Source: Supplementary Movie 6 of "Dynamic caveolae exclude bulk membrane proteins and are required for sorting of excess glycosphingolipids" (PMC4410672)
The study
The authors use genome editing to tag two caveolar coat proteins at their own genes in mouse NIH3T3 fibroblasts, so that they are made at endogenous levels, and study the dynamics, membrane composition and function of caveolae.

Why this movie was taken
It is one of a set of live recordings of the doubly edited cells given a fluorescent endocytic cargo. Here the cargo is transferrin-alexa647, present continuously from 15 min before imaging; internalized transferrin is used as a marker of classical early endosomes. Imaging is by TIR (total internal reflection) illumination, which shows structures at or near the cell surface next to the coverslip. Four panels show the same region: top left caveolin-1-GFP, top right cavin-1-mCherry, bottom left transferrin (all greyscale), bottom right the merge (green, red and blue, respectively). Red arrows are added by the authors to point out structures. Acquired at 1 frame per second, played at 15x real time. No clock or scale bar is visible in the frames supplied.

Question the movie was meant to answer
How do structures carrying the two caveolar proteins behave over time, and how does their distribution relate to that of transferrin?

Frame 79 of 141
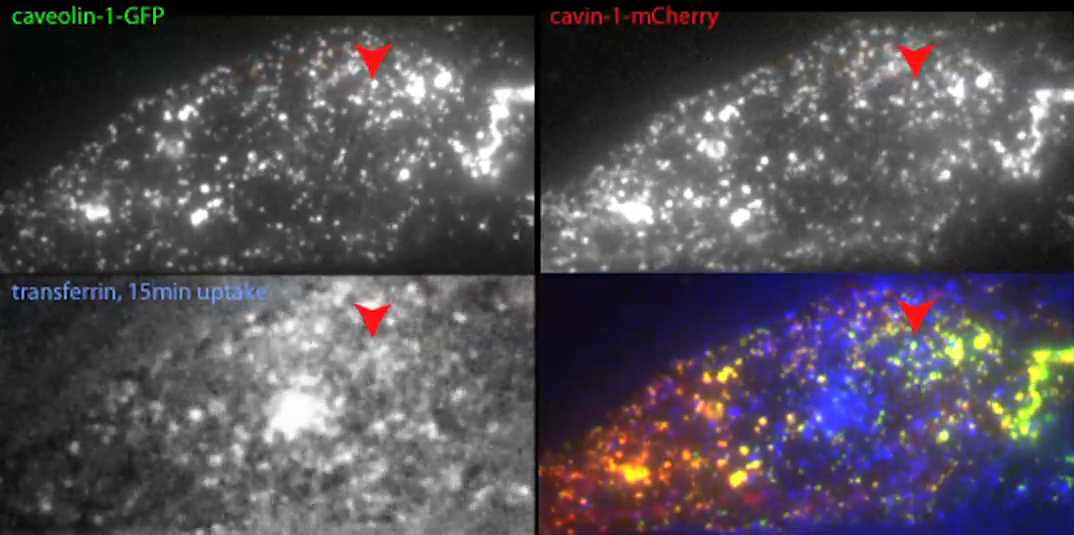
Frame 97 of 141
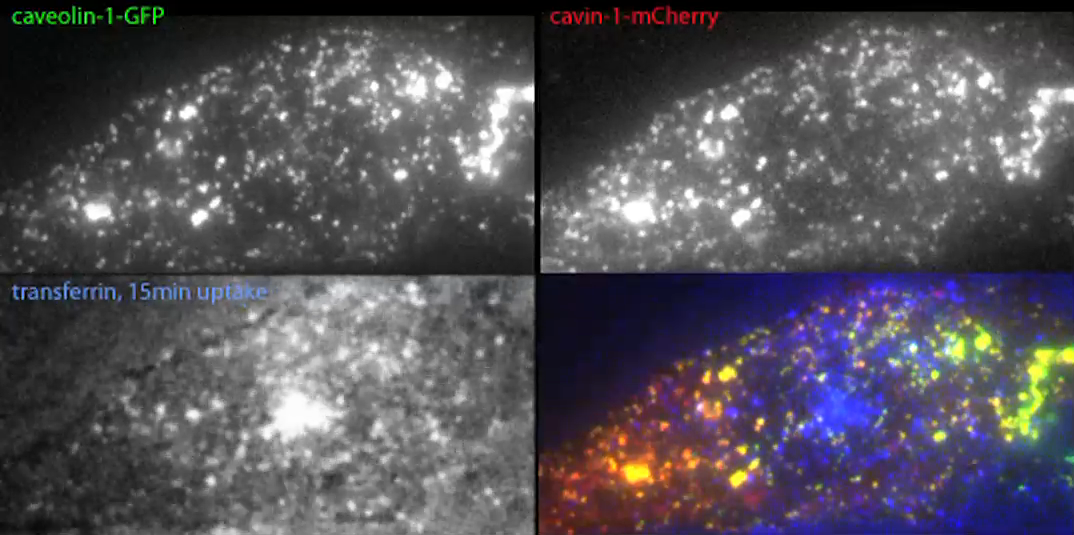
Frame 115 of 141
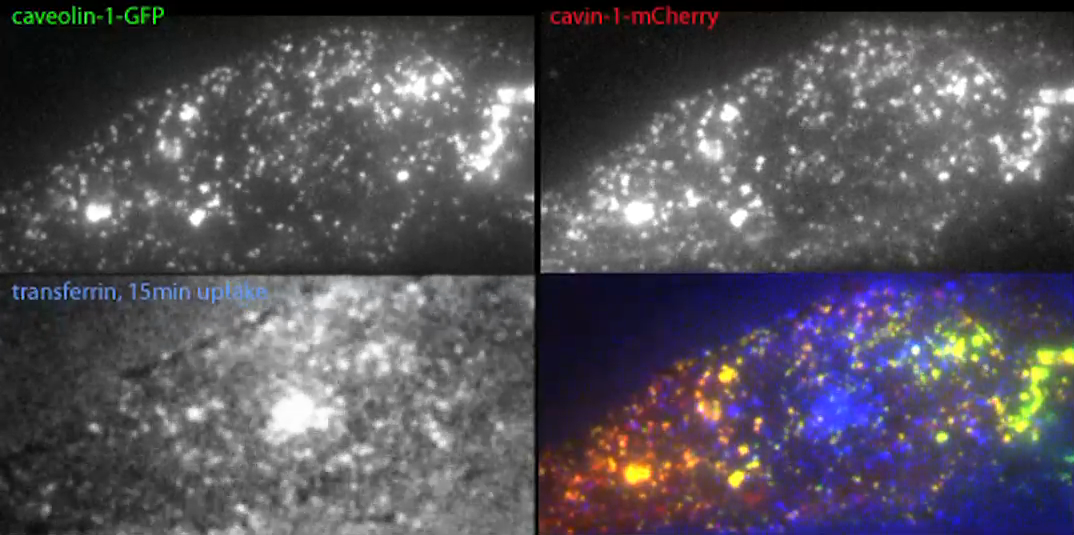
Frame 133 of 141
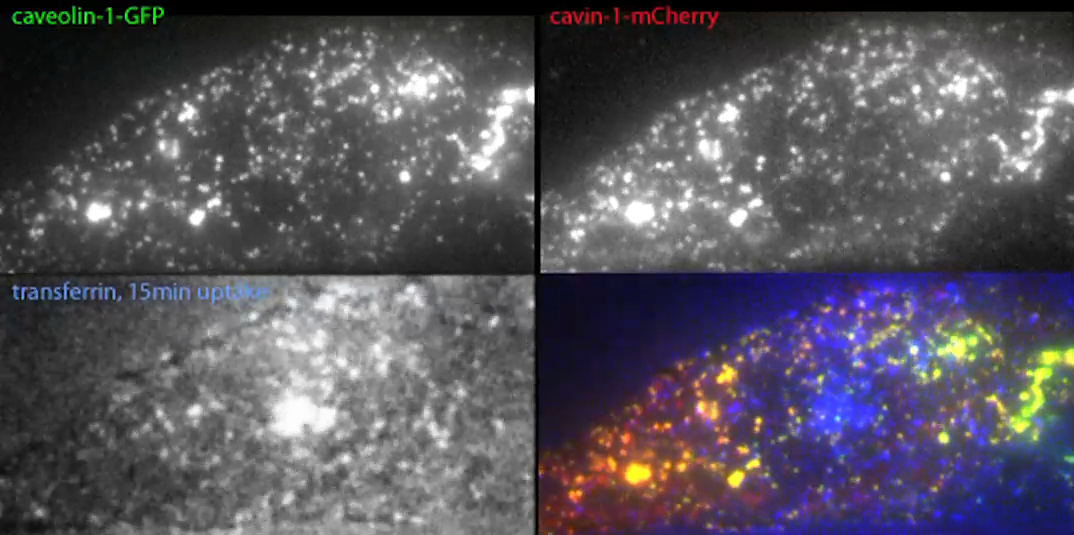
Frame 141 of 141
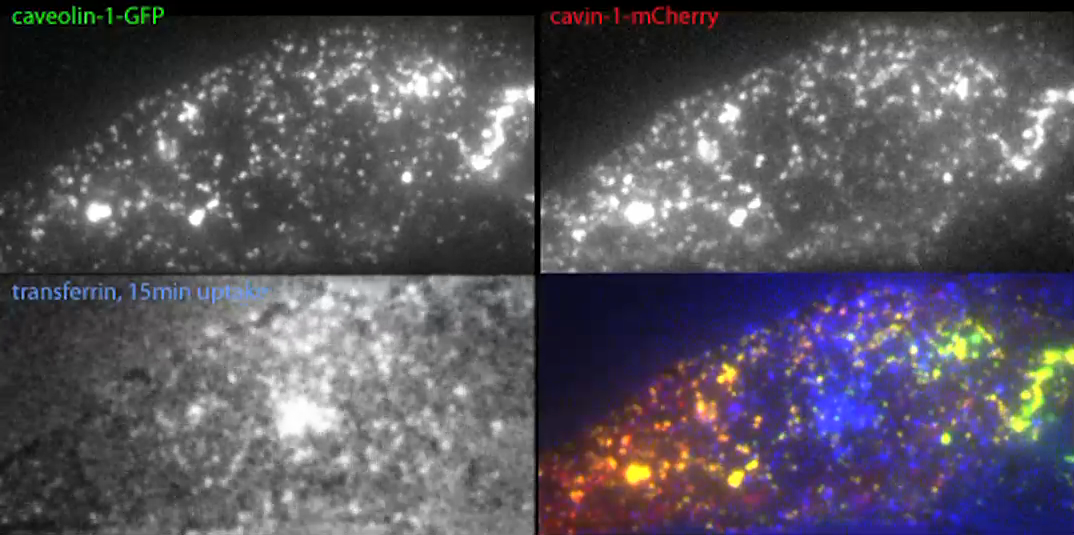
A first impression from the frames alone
Long-range caveolar carrier stops at a site already occupied by transferrin, then overlaps it for nearly a minute with its coat intact. Frames: the arrowed punctum arrives, jitters and stays put. Transferrin was at this site before arrival, shifts away briefly, then overlaps the punctum from about frame 85 to the end, and a mixed-signal spot stands out in the merge at about frames 109-125. Caveolin-1 and cavin-1 both persist. Inference: an anchored endosome or its local cytoskeleton may act as a docking site for coated caveolar vesicles without triggering cavin-1 loss. Simple stalling, or a caveola refused with the surface above an endosome, remains possible. Stationary puncta show comparable background contact (about 4% in the notes), so one event is weak evidence.

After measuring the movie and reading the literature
One caveolar carrier parks in a transferrin-rich patch
In one case, a moving vesicle that carries both caveolar coat proteins stopped in a patch of cell already rich in transferrin and then lay beside a transferrin spot for nearly a minute with its coat still visible, but caveolar spots elsewhere in the same cell overlap transferrin no more than chance, so it is not known whether the patch stopped it.

First, what could not be tested. Nothing in this movie shows depth, contact or a surface neck, and long-range carriers could not be followed in number: automatic tracking found none, not even the marked one. This is one event in one cell, picked because it stood out.

The event itself is real. The arrowed carrier crosses the cell in frames 36-62, then stays within a few pixels of one place to the end. In transit it is not consistently brighter in transferrin than its surroundings (10 frames, percentile 0.04-0.89), consistent with the movie legend. The stopping place was in the top 2% of the cell for transferrin before arrival. From about frame 85 the punctum has more local transferrin than over 90% of nearby pixels, on average, for nearly a minute. Caveolin-1 and cavin-1 both persist; cavin-1 dips at frames 74-80 and recovers.

Two details change. The break in overlap at frames 70-77 is mostly the caveolar punctum stepping about five pixels out of the patch and back. The later overlap is offset by about 3.5 px; the two spots do not step together, as caveolin and cavin do, and are drifting apart by the end. An unmeasured far-red colour offset could account for part of the gap.

Does transferrin mark parking places? For caveolar puncta in general, no sign of it. Of 582 newly parked puncta, 22 were transferrin-rich both before and after, against 19.2 (14-27) in shuffles. Among 142 stationary puncta, 2.8% were transferrin-rich, against 2.7% of pixels. The same measure does detect newly appeared transferrin spots (0.96). Against my reading: the target ranks second of those 142, and the brightest newly parked events lean slightly towards richer sites (0.58 for 20). The one parked structure in Movie 7 shows no sustained overlap.

The favoured reading, a carrier stalled or rejoining the surface among crowded endosomes, is inference; tethering remains possible.

The paper uses this movie to show that carriers can lack transferrin, and Fig. 3b covers only movement. Figs 2 and 5, the supplementary legends and the passages read do not describe the stop. Kiss-and-run contacts between cavin-1 puncta and Rab5 endosomes are published (PMC7875971). What is left is a single arrival history. Scoring many long-range arrivals with Rab5 and a surface-quenchable tag would decide it.

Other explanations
1. Tethering to, or kiss-and-run with, an early endosome with the coat kept (about 0.2). Needs depth, an endosome marker and repeat arrivals, none available. For: transferrin present before arrival, long overlap, cavin-1 still there, published cavin-1/Rab5 contacts. Against: steady 3.5 px offset, no co-stepping, 5 px excursion, later divergence, no general preference.

2. Refusion with the plasma membrane above an endosome (about 0.3, overlapping the favoured stalling account and not separable from it). For: parked with bright lasting TIR signal. Against: nothing decisive; clipping prevents a test.

3. Bleed-through (below 0.02). Against: transferrin does not rise with caveolin brightness (r = -0.05; 37 bright puncta average +1).

4. Misregistration, compression or arrow artefact (about 0.03). Alignment recomputed; masking the arrow leaves the pattern. A far-red colour offset is unmeasured and could explain part of the 3.5 px gap.

5. A different punctum after frame 62 (about 0.1). The carrier moves 8-14 px per frame between frames 60 and 62; identity rests on the authors' arrow and proximity.

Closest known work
PMC7875971 (opened): live PC3 cells, GFP-Cavin1 with Rab5a-mCherry. Caveolar puncta make kiss-and-run contacts with Rab5a endosomes, 'similar to previous observations', and a Cavin1 mutant lacking DR1 stays attached to them. It also reports little overlap between transferrin endosomes and full-length cavin-1 surface spots, in line with the chance-level overlap here. Same: coated caveolar puncta meeting early endosomes with cavin-1 present. Differs: Rab5 rather than transferrin in the live imaging, expressed cavin-1, no long-range carrier followed to an occupied site. Left as new: one arrival history.

PMC4410672 (source, opened): transferrin-positive and -negative caveolar endosomes.

PMC2171342 and PMC3003328: tried from memory, not in the open collection, not used.

PMC3531403: not opened, abstract only; caveolin-1 traffic back to the surface.

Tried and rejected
Sampling transferrin at the +258 px offset: replaced by +264 after registration. Co-movement as proof of attachment: slow x drift correlates (r = 0.64), but y does not (r = 0.04) and steps do not. Bleed-through. Arrow graphic as cause of the pattern. Preference of newly parked puncta for transferrin-rich sites: not supported. Greedy tracking of long-range arrivals: found none, so not used as a negative. A rise in cavin-1 after parking: not claimed, since in-transit values overlap the parked ones. Cavin/caveolin ratio: not used, because of clipping.

